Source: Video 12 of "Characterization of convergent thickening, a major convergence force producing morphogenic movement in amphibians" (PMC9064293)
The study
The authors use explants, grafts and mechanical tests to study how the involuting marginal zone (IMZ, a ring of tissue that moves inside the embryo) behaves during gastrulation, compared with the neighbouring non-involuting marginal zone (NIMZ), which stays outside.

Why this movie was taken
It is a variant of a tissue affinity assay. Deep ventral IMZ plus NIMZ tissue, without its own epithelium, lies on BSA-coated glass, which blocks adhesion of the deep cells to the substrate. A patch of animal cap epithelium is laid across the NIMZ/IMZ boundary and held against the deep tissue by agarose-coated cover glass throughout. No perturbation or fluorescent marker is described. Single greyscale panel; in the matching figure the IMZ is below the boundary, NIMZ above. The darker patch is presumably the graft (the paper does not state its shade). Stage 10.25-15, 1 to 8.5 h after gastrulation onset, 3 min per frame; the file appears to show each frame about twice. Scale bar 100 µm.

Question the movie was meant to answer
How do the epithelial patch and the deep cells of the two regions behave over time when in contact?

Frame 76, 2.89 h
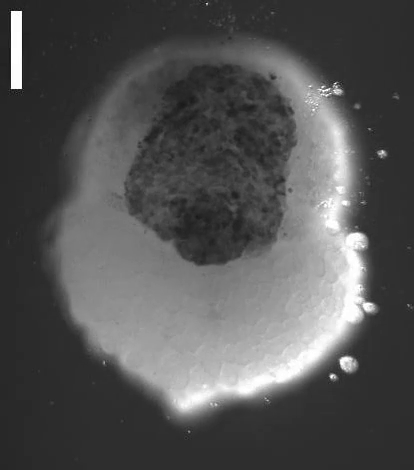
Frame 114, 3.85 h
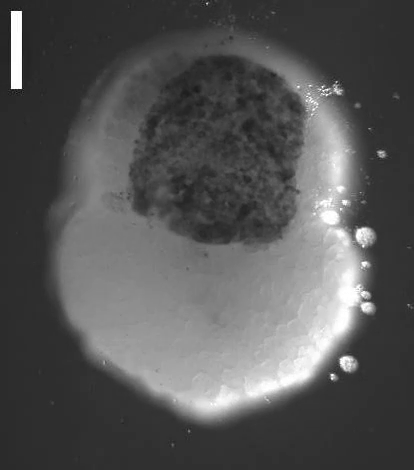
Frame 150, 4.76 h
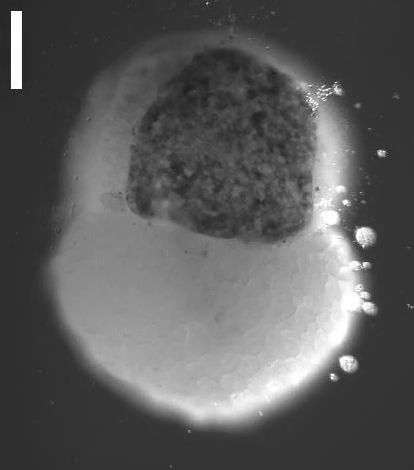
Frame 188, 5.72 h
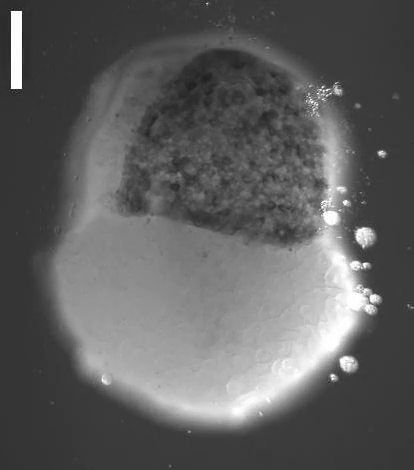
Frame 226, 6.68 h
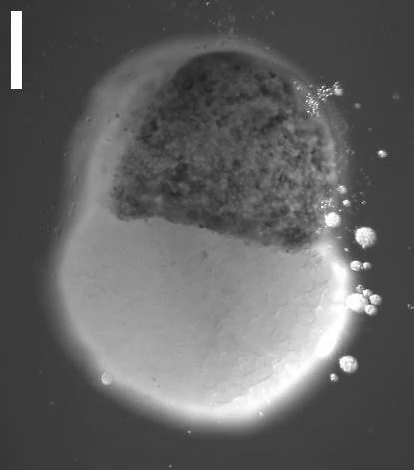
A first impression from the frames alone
IMZ cells stop advancing around the NIMZ and reverse about when the epithelium's corners reach the boundary grooves. Seen: IMZ flank cells stream toward the NIMZ until about 3.2-3.8 h, stop, then drift back until about 6.5 h, while the sheet's lower corner comes level with a groove at about 3.4-3.9 h. Established, from the background study: naked ventral explants are reported to engulf without reversal. Inference: the grafted epithelium may change which tissue is favoured at the outer surface. An NIMZ already covered by epithelium offers no advantage to IMZ cells that would cover it, so wetting turns into de-wetting. A developmental change in IMZ cohesion at this age, or relaxation after cut-edge contraction, would look similar.

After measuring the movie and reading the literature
Spreading mesoderm stops, then partly retreats
In one frog-gastrula explant, ventral mesoderm climbing the sides of its ectoderm neighbour stops at about 3.5-4 hours and partly slides back next to both grooves, but one of four sides in explants without grafted skin did the same, and the graft had not reached the tissue edge when either side turned.

In this single explant, deep ventral mesoderm (IMZ) climbs the sides of the neighbouring ectoderm (NIMZ) while a pigmented epithelial patch retreats from the mesoderm and respreads on the ectoderm. The first reader saw the climb stop and reverse, and linked this to the patch's corners reaching the boundary grooves.

What cannot be tested comes first. There is no replicate grafted explant and no matched ungrafted sibling, so the effect of the graft on reversal is untested.

The stop and return are real, but local. Flow changes from animalward to vegetalward at 3.3-3.4 h on the left and 3.9 h on the right; patch tracks give medians of 3.45 and 4.0 h, with wide scatter. Measured against the adjacent ectoderm after 4 h, 10 of 12 near-groove patches on the left and 9 of 12 on the right return by 6.5 h, by medians of 36 and 14 um. The left lower flank also returns (9 of 12). The right lower flank does not: 3 of 12, and it simply holds.

The claimed coincidence is weaker. The corners are roughly level with the grooves, but the sheet is 80-90 um from the left edge when that flank turns, and about 35-40 um short on the right. Contact between sheet and flank cannot have triggered the left turn.

The paper's ungrafted ventral movies give a split answer. In Video 16, whose legend says there is no reversal, the left flank turns at 3.54 h, and 12 of 12 near-groove patches return by a median of 29 um relative to the ectoderm. Its right flank does not return, and half its near-groove patches advance further. Video 17 advances on both flanks to about 7 h. So 1 of 4 ungrafted ventral flanks reversed: reversal does not require a graft, but age alone does not guarantee it.

The reading I favour, at about 45%, is that the mesoderm grows more cohesive and rounds up, so that a weakly spreading flank recoils. The paper reports rising mesodermal surface tension, but nothing here measures cohesion in this explant. Mechanical relaxation under glass would look much the same. A later role for the epithelium in deepening the return remains possible.

The paper describes the climb, and draws a flatter boundary later, without mentioning the return; it describes reversal only in dorsal explants. Searches found nothing closer. What is left is a modest extension of a known behaviour and a caution about 'no reversal' in ventral explants.

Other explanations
1) Epithelium over the NIMZ removes the benefit of spreading (reader's idea): as the trigger about 15%. For: both grafted flanks return near the groove, against 1 of 4 ungrafted ventral flanks; the right near-groove return grows after about 5 h, when the sheet meets that rim. Against: the left turns with 80-90 um of bare NIMZ beside the sheet and before its left edge advances; the right turns about 35-40 um short; the same return occurs ungrafted. A later, maintaining role is not excluded. 
2) Relaxation or rounding after cutting and compression under glass: about 22%. For: the angular vegetal edge rounds over the same hours. Against: the turn comes 2.5 h into filming. It overlaps the best explanation and is not separable here. 
3) Dorsal-type reversal from lateral cells in the piece: about 8%. For: both dorsal Video 21 flanks reverse. Against: dorsal turns earlier (1.6-2.2 h; these medians sit near the start of the tracked window; legend stage 10.5) and then extends strongly, which this explant does not. 
4) Tracking error, drift or slow out-of-plane rolling: about 5%. Stage drift is excluded and motion is relative to NIMZ; rolling in a single focal plane is not fully excluded.

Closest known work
PMC9064293 (opened; source; nearest known). Same: IMZ engulfs NIMZ, then reverses, in naked DORSAL explants; ventral engulfment; rising mesoderm tension. Differs: says naked ventral explants do not reverse, and does not describe the return in the grafted ventral one. Left as new: a near-groove return in 1 grafted ventral explant and on 1 of 4 ungrafted ventral flanks. 
PMC5896886 (not opened, abstract only): marginal-zone explant forces. 
PMC5450835 (not opened, abstract only): tissue surface tension in zebrafish sorting. 
Four searches gave nothing closer; older papers outside the open set were not checked.

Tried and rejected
Automatic sheet and outline segmentation failed (clipped), replaced by kymographs and row profiles; rows y=220-228 jumped to internal sheet texture, so only y=205-212 were used. A first Video 16 script failed on scale-bar detection, rerun in a check. An earlier claim that both grafted flanks reverse throughout was narrowed to the near-groove region after the NIMZ-relative test. Video 17 velocities use only patches with correlation above 0.35 and few NIMZ patches, so are semi-quantitative and not NIMZ-corrected.

